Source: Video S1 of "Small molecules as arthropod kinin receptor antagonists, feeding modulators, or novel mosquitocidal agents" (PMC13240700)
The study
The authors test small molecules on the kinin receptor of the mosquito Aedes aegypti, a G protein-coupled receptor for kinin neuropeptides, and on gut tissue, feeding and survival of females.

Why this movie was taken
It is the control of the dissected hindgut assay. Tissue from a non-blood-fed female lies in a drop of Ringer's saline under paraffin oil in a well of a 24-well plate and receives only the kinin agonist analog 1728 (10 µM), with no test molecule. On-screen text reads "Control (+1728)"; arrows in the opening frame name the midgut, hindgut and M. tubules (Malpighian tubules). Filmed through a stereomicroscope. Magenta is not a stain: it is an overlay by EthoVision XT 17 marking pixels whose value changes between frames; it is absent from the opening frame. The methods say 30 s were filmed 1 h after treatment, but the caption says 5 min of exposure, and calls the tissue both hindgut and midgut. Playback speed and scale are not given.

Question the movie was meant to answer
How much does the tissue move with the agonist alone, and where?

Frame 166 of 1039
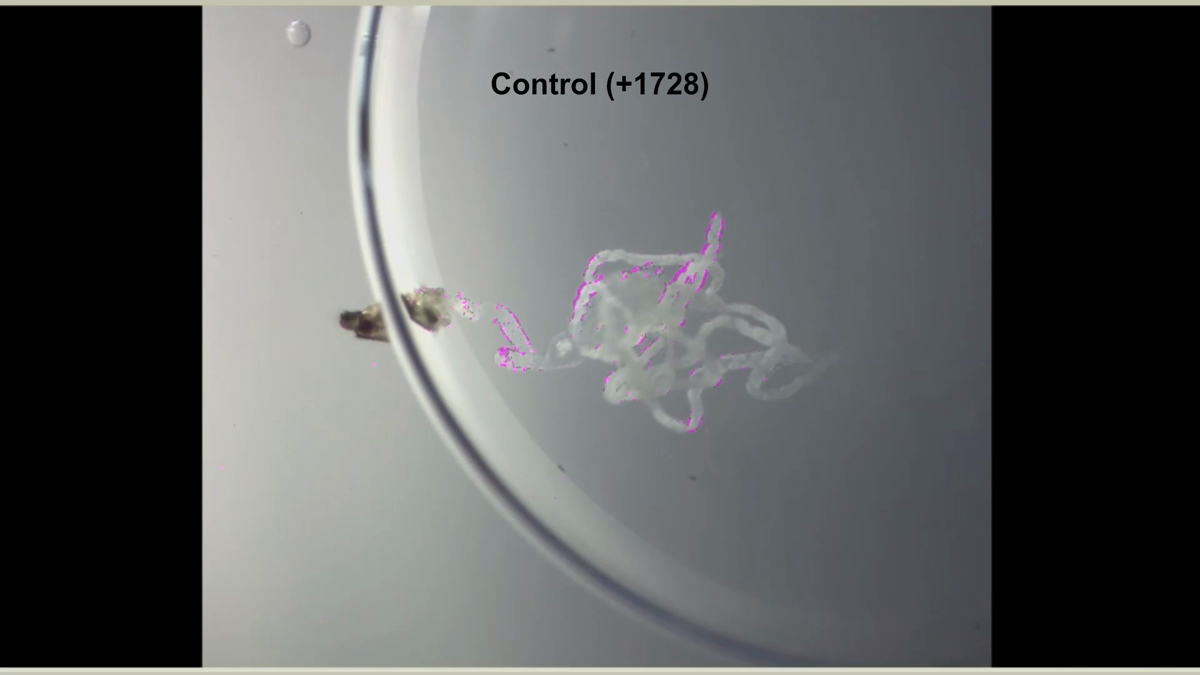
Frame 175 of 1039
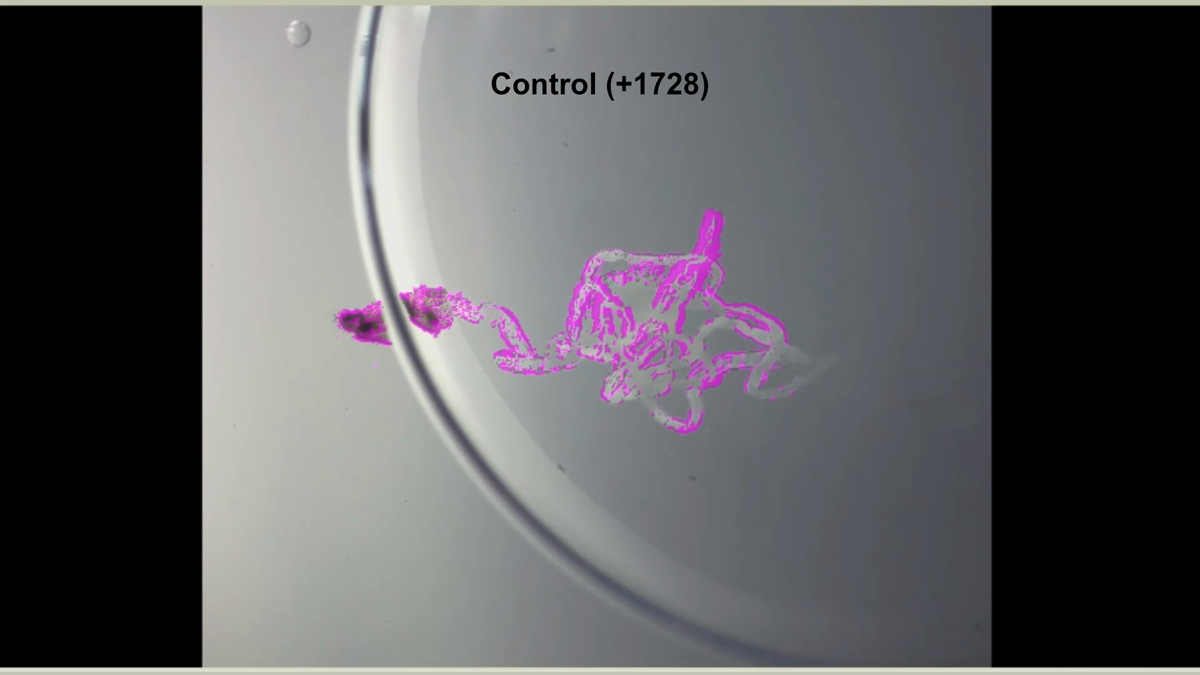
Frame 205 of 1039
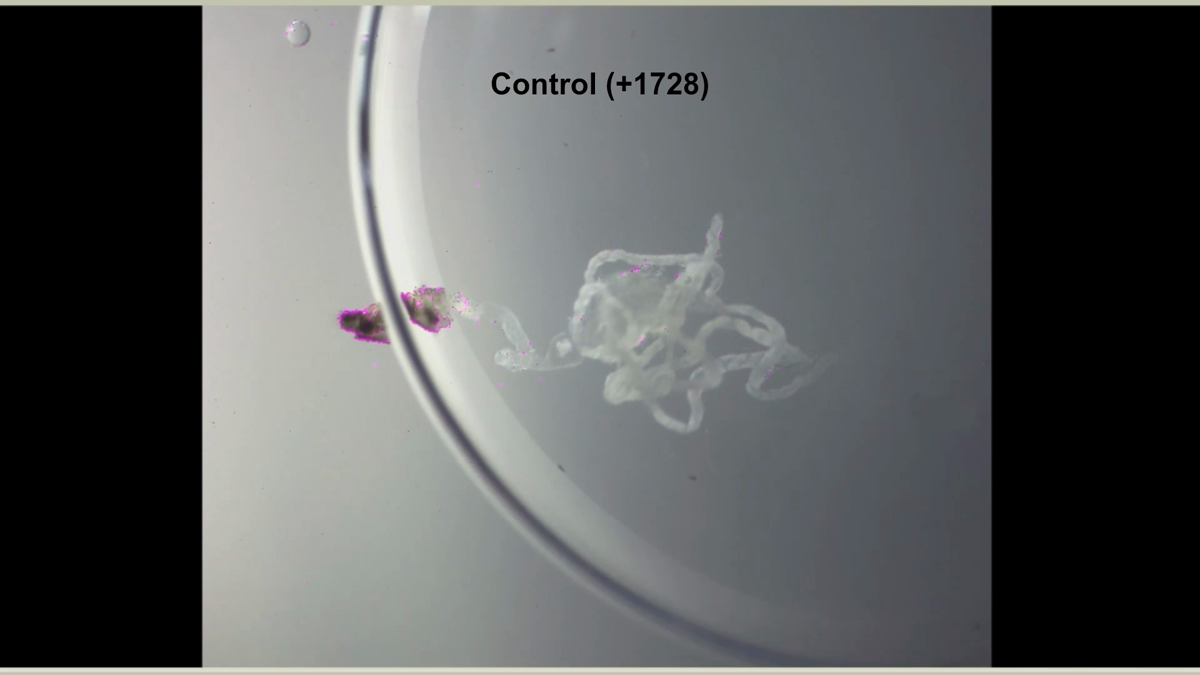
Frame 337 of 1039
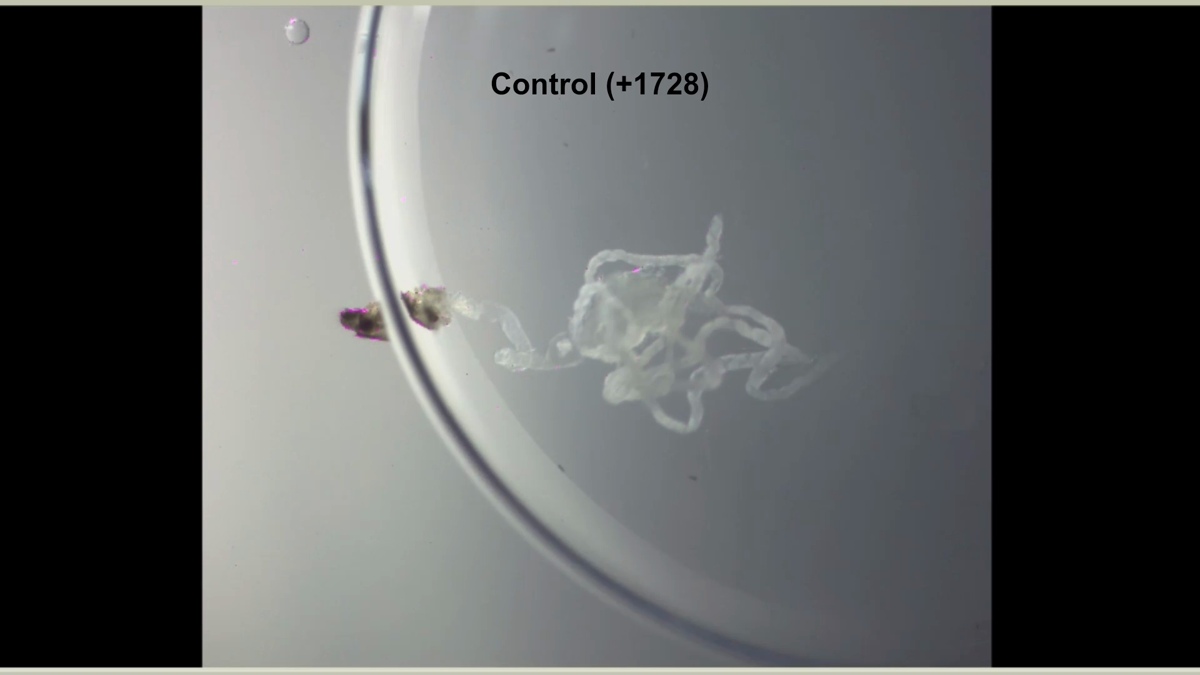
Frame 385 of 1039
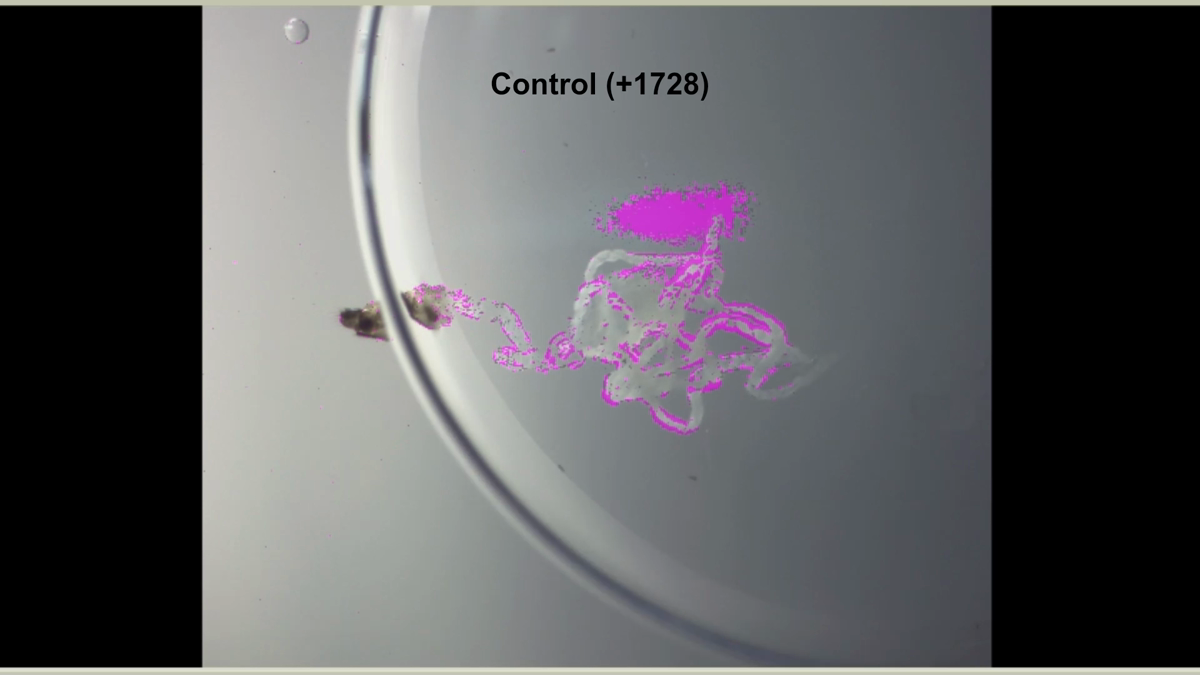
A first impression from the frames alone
The preparation seems to have two movement modes: a repeatable pull along the hindgut axis and a rarer mode with a sideways component. Seen: the overlay at frames 175, 285, 655, 856, 883 and 997 is nearly the same map each time. It is dense on the upright tubule, the diagonal tubule, the midgut edge facing the hindgut and the hindgut bend, and sparse on the tubule edges lying parallel to the pull. In the third and fifth bouts (385-406, 697, parts of 727-740) the far loops, lobe and lower loop are marked along their other edges, and the midgut mass shifts outward. Because the overlay follows edges crossed by motion, this difference suggests a different movement direction and not just a stronger bout. Inference: axial shortening of the hindgut could produce the first mode. A different muscle set or gut stretch, or moving liquid, could produce the second. The third bout would then be the second mode followed by a large version of the first (415-436). Total marked area would merge the two.

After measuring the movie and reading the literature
Dissected mosquito gut moved sideways in two bouts
In one dissected mosquito gut treated with a kinin-like drug, two of seven movement bouts began with the whole gut shifting sideways rather than roughly towards its tail end, and a bright band in the liquid changed most around those two, so liquid motion and a different muscle pull cannot be told apart.

What cannot be tested comes first: there is no film with the liquid surface fixed, none without agonist, and no second agonist-only gut. The antagonist film has no bouts. Cause therefore stays open, and everything below concerns one gut and seven bouts.

The gut lies loose in saline under oil, tethered at its tail end, and moves in seven bouts. Two of the seven, bouts 3 and 5, begin in a different direction. Fitting the overlay with shifted copies of the quiet image gives axes of 78 and 85 degrees for these, against 134-182 degrees for the other five, with non-overlapping bootstrap spreads and little effect of threshold or smoothing. Pixels free of overlay agree: almost pure upward shifts of 2.4-2.8 and 4.5 px. Known shifts were recovered and dust on the well stayed put within both bouts.

The reader's picture needs three corrections. The ordinary bouts are not a uniform pull along the hindgut: in four of the five, left, right and bottom parts of the gut give different axes, and only the part facing the hindgut moves roughly horizontally. The sideways bouts are the uniform ones. 'Two modes' is also too strong: bout 4 is intermediate, bout 3 turns within itself, map 703 also resembles ordinary maps, and unsupervised clustering did not find the two groups. And frames 415-436 are not a larger ordinary tug: the gut slid 15-20 px and stayed there.

A bright band above the gut changes most in the same two bouts. In bout 3 it brightens before the gut moves, and around 553-623 it rises and falls while the gut is still, so it is not merely an effect of gut motion. Uniform carriage and a lasting slip fit liquid moving the gut. But the band lags the gut in bout 5, rises once with no bout, and a two-of-seven match arises by chance once in 21. The hindgut is also marked in both sideways bouts, so a pull from another hindgut segment remains nearly as likely.

The paper reports only pixel-change activity (Figs 3 and 10; text); its supplement covers feeding. The nearest paper I opened, the laboratory's tick midgut study, used a coverslip to prevent floating.

What remains is a caution: in this film marked area adds together gut bouts of different direction, a passive-looking slip and glare. The test is many agonist-only guts filmed under a coverslip without overlay.

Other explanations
(a) A different contraction site or muscle set in the bent hindgut, about 35%. FOR: hindgut bend and junction are marked at 393, 403 and 703-733, hindgut box about -1.5,-1.7 px at 393, gut moves before glare in bout 5. AGAINST: glare leads in bout 3; no local contraction was resolved under the overlay; n=2. (b) One kind of contraction with varying geometry or pinning, giving a continuum of directions, about 25%. FOR: bout 4 is intermediate (134 deg), clustering fails, bout 3 turns within itself. AGAINST: bootstrap spreads of bouts 3 and 5 do not overlap the other five. (c) Camera or plate shift: excluded by fixed points. (d) Overlay artefact or amplitude only: contradicted by tracking and by bout 1, which has similar marked area but another axis.

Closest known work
Nearest: PMC11091117 (opened in passages), same laboratory and EthoVision activity, tick midgut with kinin. Same: kinin-driven gut movement scored as changed pixels. Differs: tick midgut, coverslip 'to prevent the midgut from floating'; no direction in the passages read. PMC7255104 (opened in passages): Aedes aegypti ilea and recta, rectal contraction frequency, no direction of movement. PMC4244571 (listing only, a check, not opened): sequential hindgut and sphincter contraction in fly larvae. Left as new: only the direction difference between bouts in this one preparation.

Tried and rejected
A whole-gut rigid fit stuck in the optimiser; misplaced anchor boxes (redone in 19). Corrected anchor marking is low at the start of bouts 3 and 5 but also of bout 4, so it does not separate modes. Unsupervised clustering failed to give the two groups. Bubble and third speck could not be tracked. The pre-bout glare value for bout 1 in a check is invalid, because its reference frame still carries the opening arrows. Heavily marked frames bias tracking, and fine hindgut shortening could not be measured under the overlay.

